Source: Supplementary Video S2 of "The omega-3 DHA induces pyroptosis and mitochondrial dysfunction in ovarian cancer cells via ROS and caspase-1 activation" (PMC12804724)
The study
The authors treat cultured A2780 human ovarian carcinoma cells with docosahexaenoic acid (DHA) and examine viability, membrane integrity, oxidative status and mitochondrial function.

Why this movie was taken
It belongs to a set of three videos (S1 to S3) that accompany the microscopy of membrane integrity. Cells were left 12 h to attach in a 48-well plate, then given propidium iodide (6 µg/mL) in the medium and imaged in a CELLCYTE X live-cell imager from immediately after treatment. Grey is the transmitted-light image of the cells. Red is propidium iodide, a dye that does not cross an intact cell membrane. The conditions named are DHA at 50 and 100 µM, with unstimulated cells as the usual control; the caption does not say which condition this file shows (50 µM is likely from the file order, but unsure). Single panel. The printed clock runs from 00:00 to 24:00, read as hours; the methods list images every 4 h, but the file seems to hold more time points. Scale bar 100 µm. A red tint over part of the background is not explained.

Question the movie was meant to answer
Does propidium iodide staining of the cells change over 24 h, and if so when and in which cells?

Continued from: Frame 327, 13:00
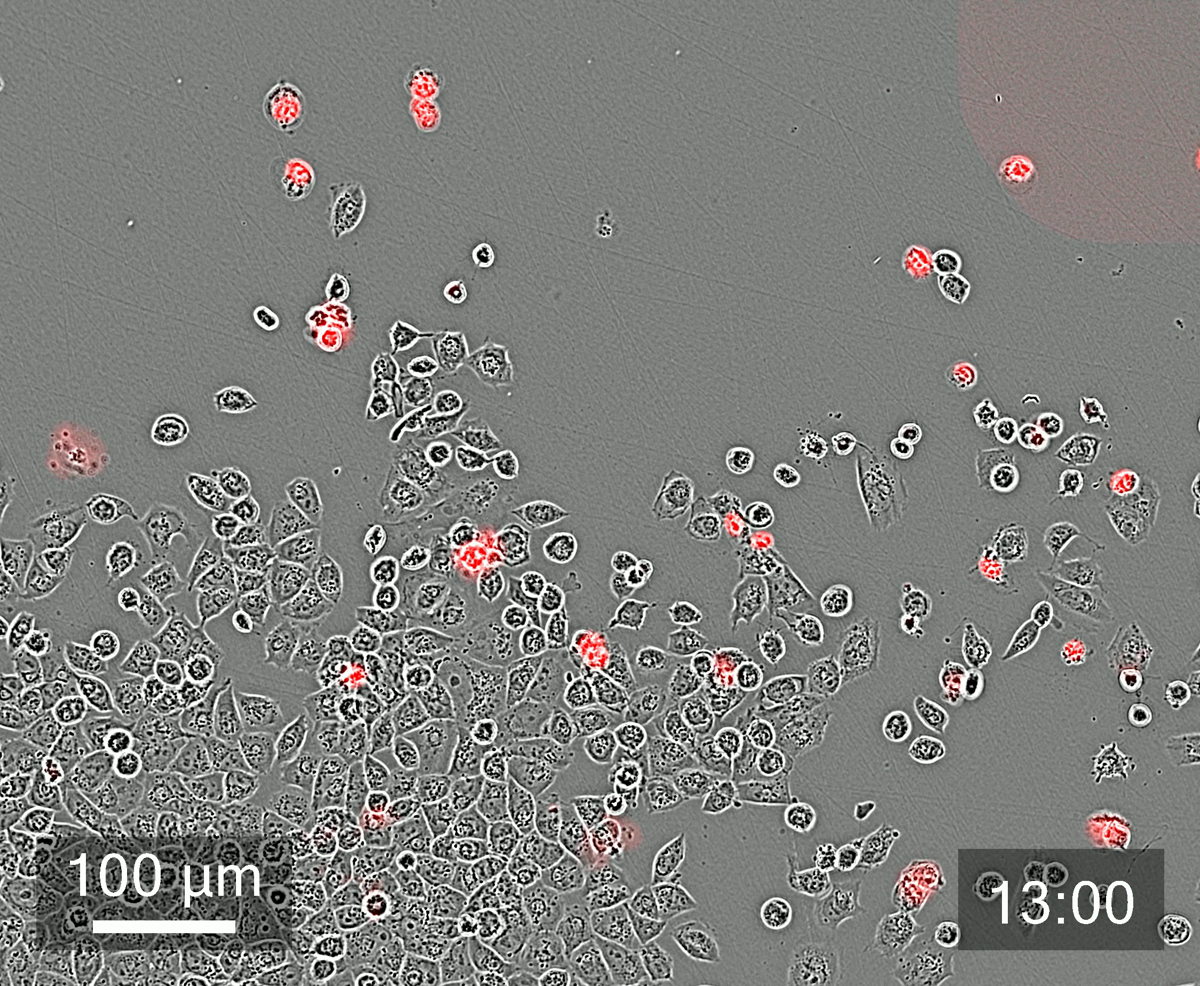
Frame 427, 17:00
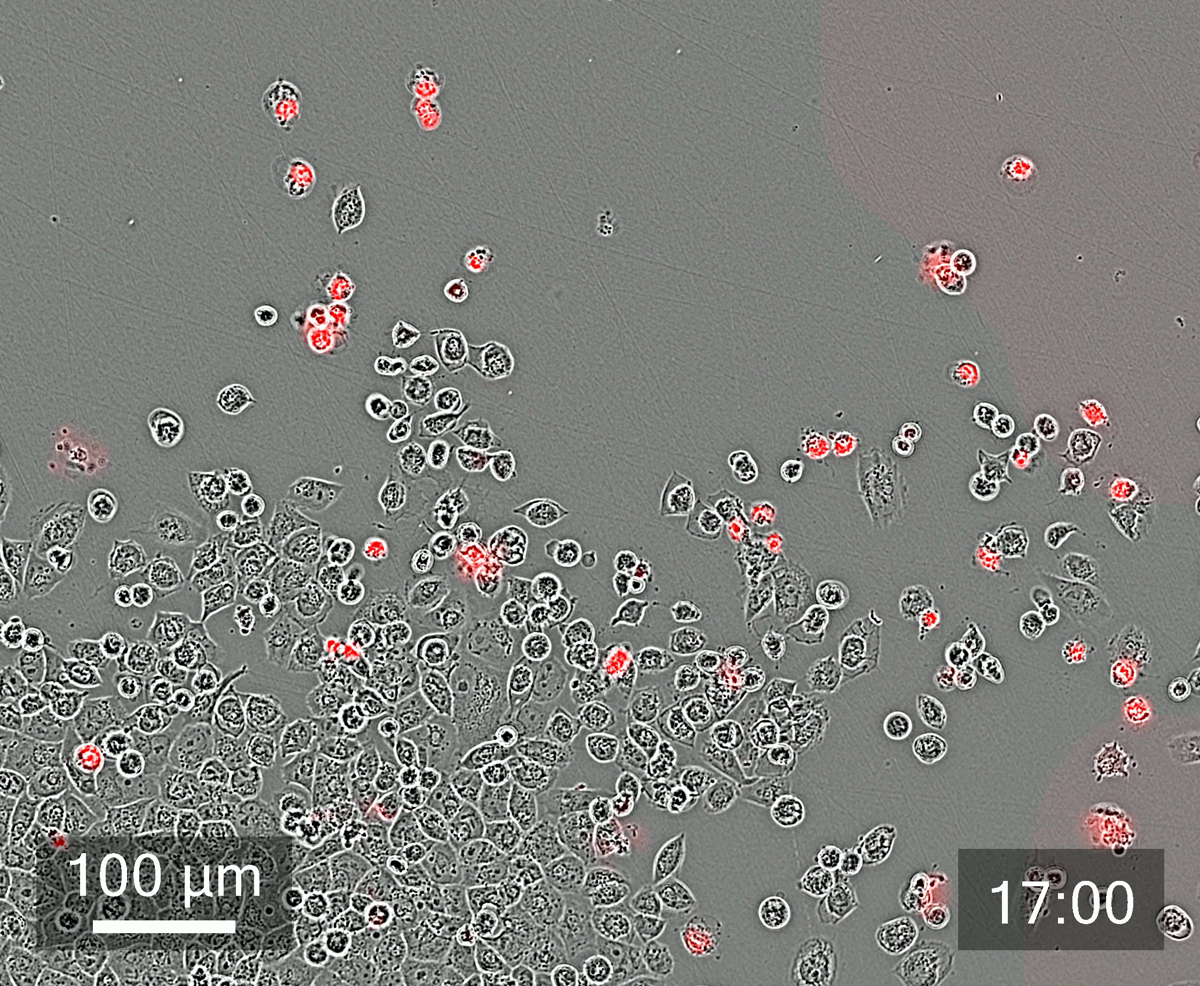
A2780 cells that contracted earlier keep crossing into membrane failure, each on its own schedule; PI-stained bodies rise from about 22 to 31. A shrunken cell touching the outlying cluster of corpses excludes PI at 14 h and is filled by 15 h. An isolated round cell beyond the upper sheet stains by 16 h. Next to a long, spread cell, a small sphere admits PI by 16 h and its beaded neighbour by 17 h.

The two long-blebbed bodies also begin to leak. The beaded cell beyond the sheet, formed by 5 h, fills with PI by 15 h, and the cluster of spheres at the sheet's edge breaks into finer beads by 14 h and shows faint PI by 16 h. Intact membranes that give way about 10 h or more after blebbing fit secondary necrosis. The long spread cell stays flat and PI-negative, arguing against rapid bystander killing.

A contracted cell at the sheet's lower edge goes from a trace of PI at 16 h to strong, granular staining at 17 h, so some failures remain abrupt. Older corpses disperse: the first-stained member of the small trio swells into a diffuse PI cloud.

Rounding is reaching deeper into the sheet, probably as adhesion weakens, yet most cells there still exclude PI.

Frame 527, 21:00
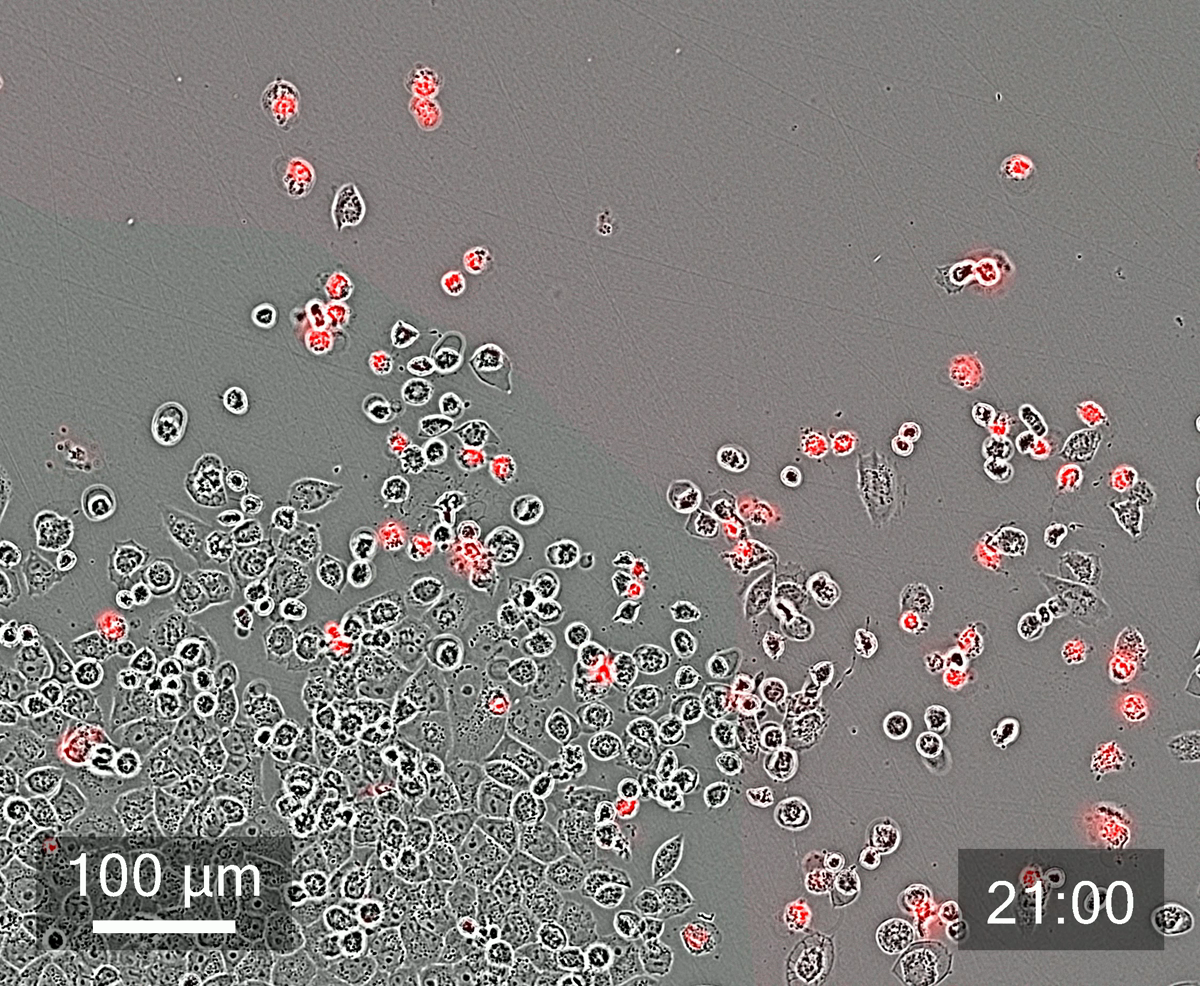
Membrane failure now spreads faster among A2780 cells that had already contracted; PI-stained bodies rise from about 31 to 49. In the upper group, two cells are stained by 19 h and several more by 21 h, while neighbours of similar shape exclude it. Not every failure is abrupt: the small sphere beyond that group, faintly stained since about 11 h, turns bright only by 21 h, so a partial leak can last about 10 h before full uptake. One member of the cluster of spheres at the sheet's edge also fills by 21 h.

Others are only now letting go. A spread cell beside the sheet pulls in from 18 h and by 20 h is a compact body trailing a thin retraction fibre, PI-negative throughout. Two round cells nearby deform and push out large, smooth lobes without PI, so their cortex probably still generates force. Several PI-negative cells show clear blisters around condensed contents, perhaps where membrane has separated from the cortex; this does not identify a death pathway.

Dead cells keep deteriorating: one compact PI-positive corpse swells into a diffuse ball by 19 h, and an outlying PI cloud fades further.

The dense core is rounding and loosening but mostly excludes PI, as does the long spread cell beside two corpses, so the response remains strongly uneven.

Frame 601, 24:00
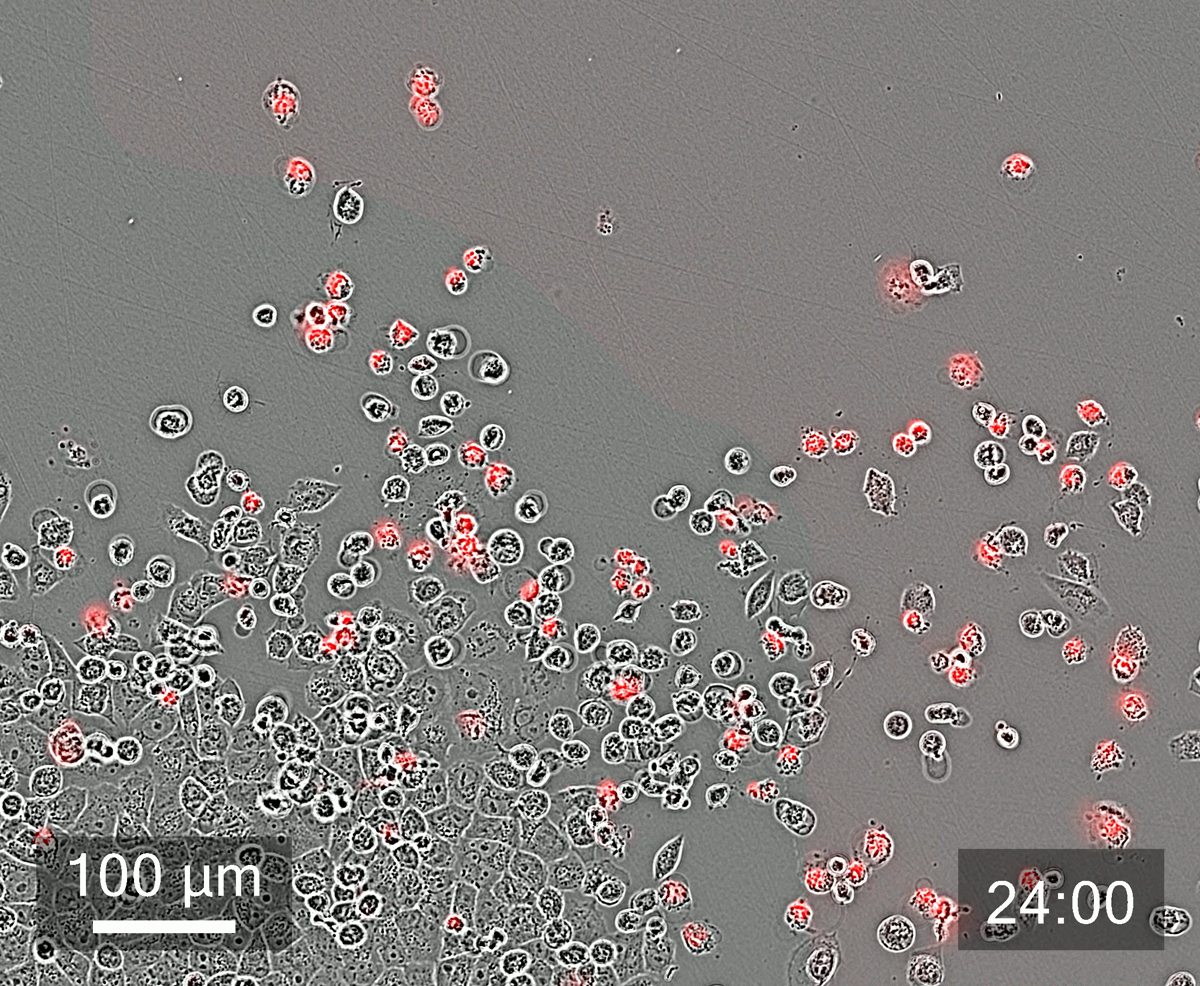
Membrane failure accelerates in this last interval and spreads into the loosened outer sheet, still mainly among A2780 cells that had already contracted: about 23 new stained bodies appear, against about 14 in the three hours before. A triangular cell in the upper group stains by 23 h. Two touching spheres beyond the sheet go from faint to strong PI almost together by 23 h, perhaps as sisters in similar states. The cluster of spheres at the sheet's edge, first seen at 1 h, is now stained throughout, so it was dying material that had kept its barrier for about 15 h.

Late holdouts are now losing their grip: the long spread cell beside two corpses retracts from 22 h into a compact, spiky body, still PI-negative, so its earlier resistance was a delay.

Many rounded cells keep clear eccentric blisters without PI, so membrane detached from the cortex can still be a barrier. It does not always last: near the lower margin a blistered cell fills with PI by 22 h. Inside the sheet, one compact PI-positive body becomes diffuse and granular.

By 24 h PI uptake has risen progressively and unevenly, yet many rounded cells and the flattened core exclude it. The pattern fits slow, asynchronous death with late permeabilization. In the probable untreated companion (S1), cells stay spread and fill more of the field, so a DHA effect here is likely.

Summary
A2780 cells exclude PI while their plasma membrane is intact; once it fails, the dye binds nucleic acids and brightens. At 00:00 most cells are spread and PI-negative, with a few stained bodies that are probably background death or debris. Through 02:00 failure stays confined to isolated individuals, and some cells probably still divide. From 03:00 to 09:00 single cells bead, round up or swell, and some then fill with PI, though at least one fails while still spread. Sparse cells at the margins contract earliest. From 10:00 to 17:00 contracted and beaded cells lose their barrier on separate schedules, while rounding spreads inward, probably as adhesion weakens. From 18:00 to 24:00 staining speeds up, reaches the loosened outer sheet, and late holdouts retract. At 24:00 many rounded cells and much of the flattened core still exclude PI. The order suggests cytoskeletal and adhesive collapse first and permeabilization later, as in apoptosis with secondary necrosis. PI cannot name the pathway: the blistered, ballooned cells would also fit ferroptosis, in which ballooning is described (PMC11116305), and a ferroptosis inhibitor reduces DHA killing in prostate and colorectal cancer lines (PMC12078387).

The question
Yes, PI staining increases over 24 h, gradually and cell by cell. An approximate automatic count finds about 5 stained bodies at 00:00, 15 at 09:00, 31 at 17:00, 49 at 21:00 and 68 at 24:00, out of several hundred cells; it misses faded corpses. PI appears mainly in cells that had already rounded, beaded or shrivelled, first among sparse and marginal cells and later in the loosened outer sheet. The shifting broad tint does not track cells and is not uptake. Companion video S1, probably the untreated control, goes only from about 17 to 33 stained bodies while its cells stay spread and grow from about 55 to 80% of the field. Here cell cover does not grow (about 40 to 38%). In S3, probably 100 µM, nearly every cell is stained by 24:00. The graded series supports a dose-dependent DHA effect, with this movie intermediate, but the files do not label their conditions and each shows one field.

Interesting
1. The dense core stays flatter and mostly PI-negative at 24:00 while sparse cells collapse: PI covers about 13% of cell area at intermediate density but 4% in the densest third, against about 2% in both in S1. In S3 the densest region also lags before catching up, so crowding appears to delay failure. Neighbours may protect one another, or crowded cells may each receive less lipid. In liver cancer cells, high density confers resistance to ferroptosis (PMC8717939). The pattern is fairly certain, the cause is not. Test: vary plating density at fixed total and fixed per-cell DHA, with vehicle controls.

2. Contraction or blebbing can precede leakage by many hours. A cluster of spheres formed by 01:00 first shows PI near 16:00, and an isolated sphere present since 06:00 still excludes it at 24:00. Some cells fill within an hour, while one sphere leaks faintly for about 10 h first. The delay is clear, the mechanism a guess. Test: image annexin V, a caspase reporter and a cortical actin marker, with caspase and ferroptosis inhibitors.

3. Some corpses lose PI: an outlying one is bright at 09:00, dim at 17:00 and essentially unstained at 24:00, having swollen and spread first. Compact corpses imaged equally often keep about half or more of their signal, so bleaching alone does not explain it. Nucleic acids probably degrade or disperse, so endpoint counts may miss early deaths. Test: track cumulative events with a nuclear label.

